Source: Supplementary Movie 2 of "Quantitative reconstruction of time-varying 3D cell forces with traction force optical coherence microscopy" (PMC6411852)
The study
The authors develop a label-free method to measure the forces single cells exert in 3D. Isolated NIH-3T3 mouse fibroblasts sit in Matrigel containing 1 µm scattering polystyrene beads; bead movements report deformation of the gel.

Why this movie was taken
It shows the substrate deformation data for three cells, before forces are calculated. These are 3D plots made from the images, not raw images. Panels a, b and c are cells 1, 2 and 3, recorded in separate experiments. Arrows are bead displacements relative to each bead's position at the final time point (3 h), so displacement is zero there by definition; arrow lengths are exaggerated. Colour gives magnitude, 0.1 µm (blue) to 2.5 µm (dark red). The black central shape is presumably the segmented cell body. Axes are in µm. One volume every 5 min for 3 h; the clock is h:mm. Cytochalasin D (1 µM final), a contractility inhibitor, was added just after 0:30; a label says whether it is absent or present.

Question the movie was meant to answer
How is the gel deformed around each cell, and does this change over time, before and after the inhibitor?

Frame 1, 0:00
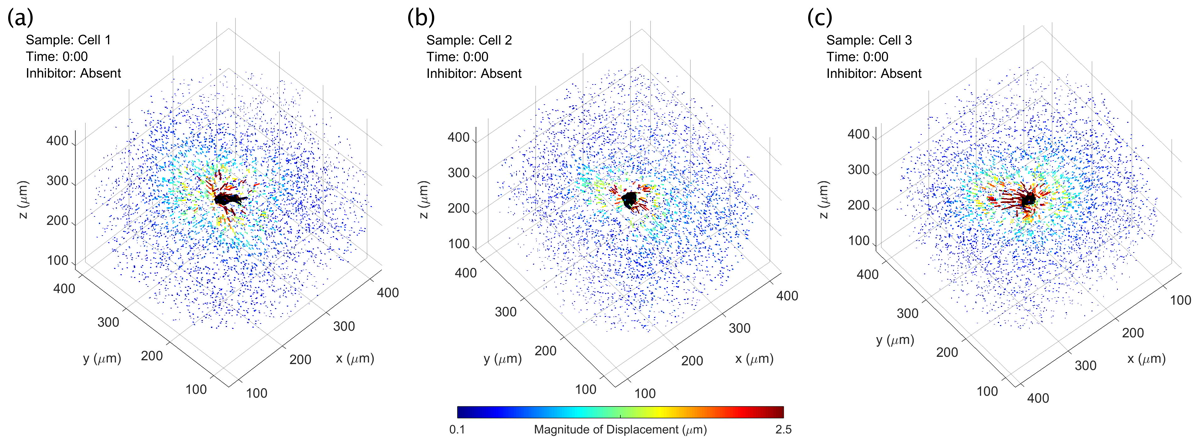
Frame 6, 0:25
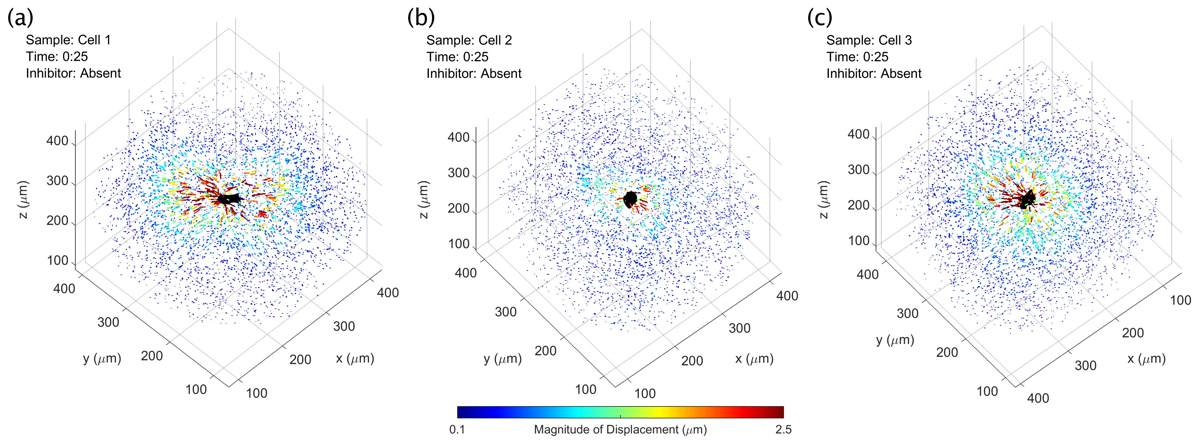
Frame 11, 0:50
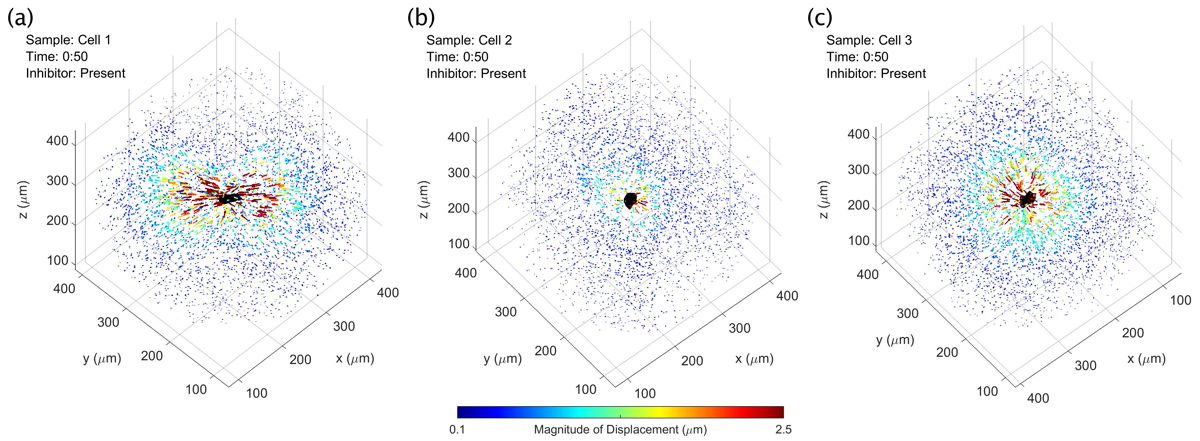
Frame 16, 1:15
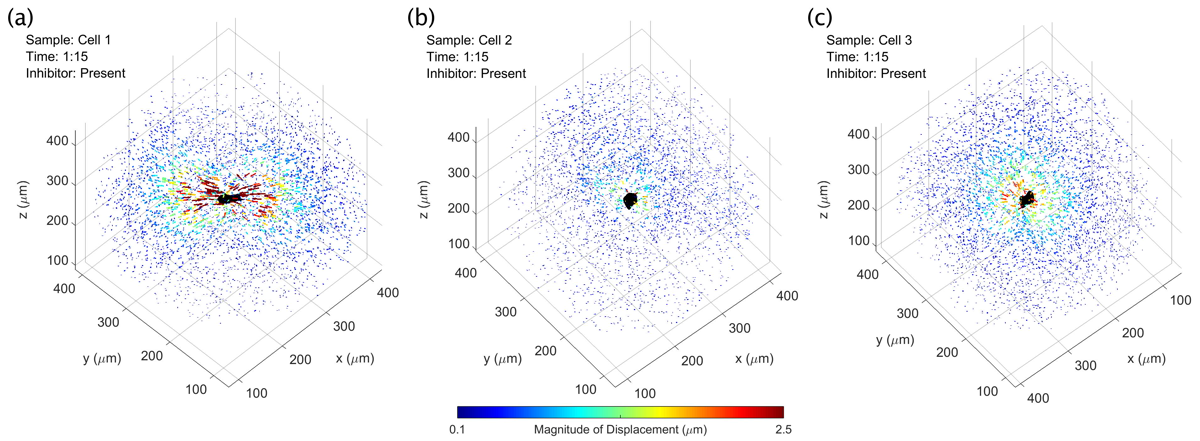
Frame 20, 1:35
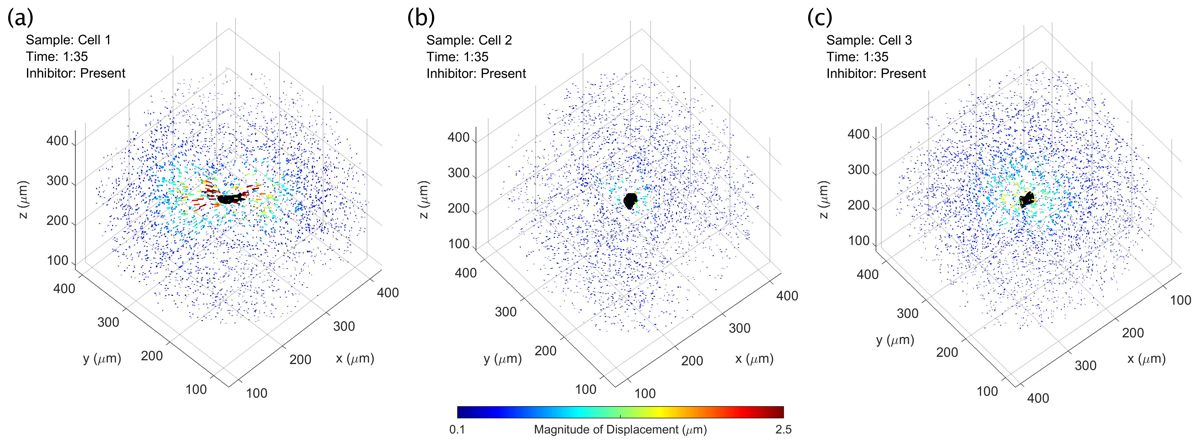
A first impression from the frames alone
Before the drug, cell 1 turns a roughly radial field into a two-ended one, losing load in one direction while gaining it along its long axis. Seen: at 0:00 the displaced beads surround the cell, with a tail of moderate displacement below it and little beyond the end with extensions. By 0:25–0:30 the lower tail has faded and strong displacement lies at both ends of the long axis. Established: fibroblasts can switch between multipolar and bipolar force patterns as stress fibres align. Inference: the loss on one side with gain on another looks like redistribution of load in one cell within about half an hour, not simply stronger pulling. All values are relative to the 3 h state, and a permanent remodelled component could add to the apparent change.

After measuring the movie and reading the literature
One fibroblast's pull becomes two-ended before treatment
Before any drug, one of three fibroblasts in a soft gel went within half an hour from drawing the gel in about equally along and across its length to drawing it in mainly at its two ends, while the gel beside it moved back outward; whether the cell let go at its sides or the gel was merely squeezed outward is not settled.

A contractile cell draws its gel inward. In one of three cells shown, the direction of that pull changed before any drug arrived. What could not be tested comes first: the plots and one raw plane do not give 3D bead coordinates, so axial, transverse and vertical pull cannot be fully separated.

Around cell 1, strong displacement grew at both ends between 0:00 and 0:30 (left 324 to 696 pixels, right 89 to 496) and fell below and above (189 to 107; 162 to 75); anisotropy rose from 0.19 to 0.45. Raw images of the cell's plane, which the supplement links to cell 1, let me track beads against 0:00 directly. Beads off the ends moved in 1.44 um (95% 0.98 to 2.38); beads off the sides moved out 0.68 um (0.30 to 1.13). Far planes showed 0.05 um or less. Relative to 3 h, axial and side load began similar (1.51 and 1.33 um) and reached 2.92 and 0.61. The observation is real and does not depend on the final reference. Its size does depend on the chosen centre (axial 0.24 to 2.46 um), though its sign did not in 12 of 12 choices.

The cell shortened meanwhile (153 to 111 px), and published total force rose. 

Is load lost at the sides? An elastic gel bulges outward around a contractile pair. The side/axial ratio of change, -0.48 (-0.96 to -0.18), includes the passive value near -0.27. Axial-minus-transverse pull rose in 6 of 6 fitted models, clearly in 4. Axial gain by itself was clear in only 2 of 6, with negative estimates in 2; transverse loss was clear in none. So a more two-ended pull is supported; redistribution is possible; stress-fibre alignment is untested.

Nothing here extends to fibroblasts in general. Cell 3, whose contractility the paper also reports as rising, became less anisotropic (0.33 to 0.11), and cell 2 fell from 0.47 to 0.37.

The paper reports rising contractility and end-concentrated traction, but its figures average over direction or show one moment. Isotropic fields round rounded cells and dipoles round elongated ones are known, as are fibroblasts changing force state over hours and protrusion retraction moving matrix. What remains is a half-hour time course in one cell: a new case of a known kind. The deciding test is a force dipole tensor per volume, with directions, in all ten cells.

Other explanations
1. True redistribution: transverse holds released while axial ones engage. For: all six fits give a transverse loss; thin side processes come and go in the raw images. Against: zero lies inside the 95% range in 6 of 6. About 40% as a component.
2. Axial pull alone, with sides bulging passively. For: the passive ratio lies inside the measured range. Against: the best estimate of side motion exceeds it. About 45%.
3. Change in vertical pull contributing to the side motion. It cannot be excluded in one plane; up and down sectors of the 3D plot both fall, which argues against growing vertical pull, not against falling vertical pull. About 25% as a contributor.
4. Unchanged pattern, only stronger. Against: opposite signs at ends and sides. Under 3%.
5. 3 h reference or plastic remodelling. Against: present relative to 0:00. Under 3%.
6. Image distortion, drift, or the paper's linear motion correction. For: the authors suspect drift-related distortion late in the series, and a far plane shifts up to -0.30 um by 3:00. Against: 0.05 um or less in far planes from 0:00 to 0:30, with translation-only tracking. About 4%.
7. Gel viscosity or settling. Relaxation time about 112 s is too short. About 3%.

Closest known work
Nearest opened: PMC4909212: MDA-MB-231 cells in collagen, rounded cells with weaker, more isotropic strain and elongated cells with a dipole pattern. Same two patterns; differs in cell type, gel, and comparing different cells at one time. 
PMC13192779 (passages opened): fibroblasts with traction microscopy, three force-magnitude states with hour-scale dwell times, and a dipole ratio as a metric. Single fibroblasts changing over time is therefore known; differs in planar Fourier traction analysis and slower transitions.
PMC6946139 (opened): retraction of endothelial protrusions coincides with rising matrix displacement. Sprouts, no whole-cell anisotropy.
PMC2764386 (opened): fibroblasts pull collagen by extending and retracting on the spot. No per-cell 3D displacement map.
PMC6411852 (source, opened): same data, rising contractility only.
PMC6396918 (abstract only): turning traction dipoles in keratocyte pairs.
Left as new: in 1 cell, a time course from near-equal to two-ended inward displacement in a 3D gel over about 30 min, with side displacement falling while the cell shortens. The search covered open-access titles and abstracts only.

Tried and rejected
Movie 3 arrows by black-pixel components: tick marks and gridlines contaminate the lower sector. Black-cell shape in Movie 2: too small and overdrawn. First sector script failed, rerun in a check. Two-dipole least squares over all beads: R2 0.3-0.4 before the drug and one interval (0:00 to 0:40) picked a different best axis, so not relied on. Earlier fit with ordinary bootstrap had suggested a clear axial gain; a check, with spatial blocks and other vertical-force assumptions, shows that this holds only without vertical force, so I narrowed the claim. The a check permutation p of 0.0005 is not used as strength of evidence: neighbouring beads are not independent, and the same test also gave 0.0005 for the tiny changes at the end of the series. The paper's traction maps were not quantified.

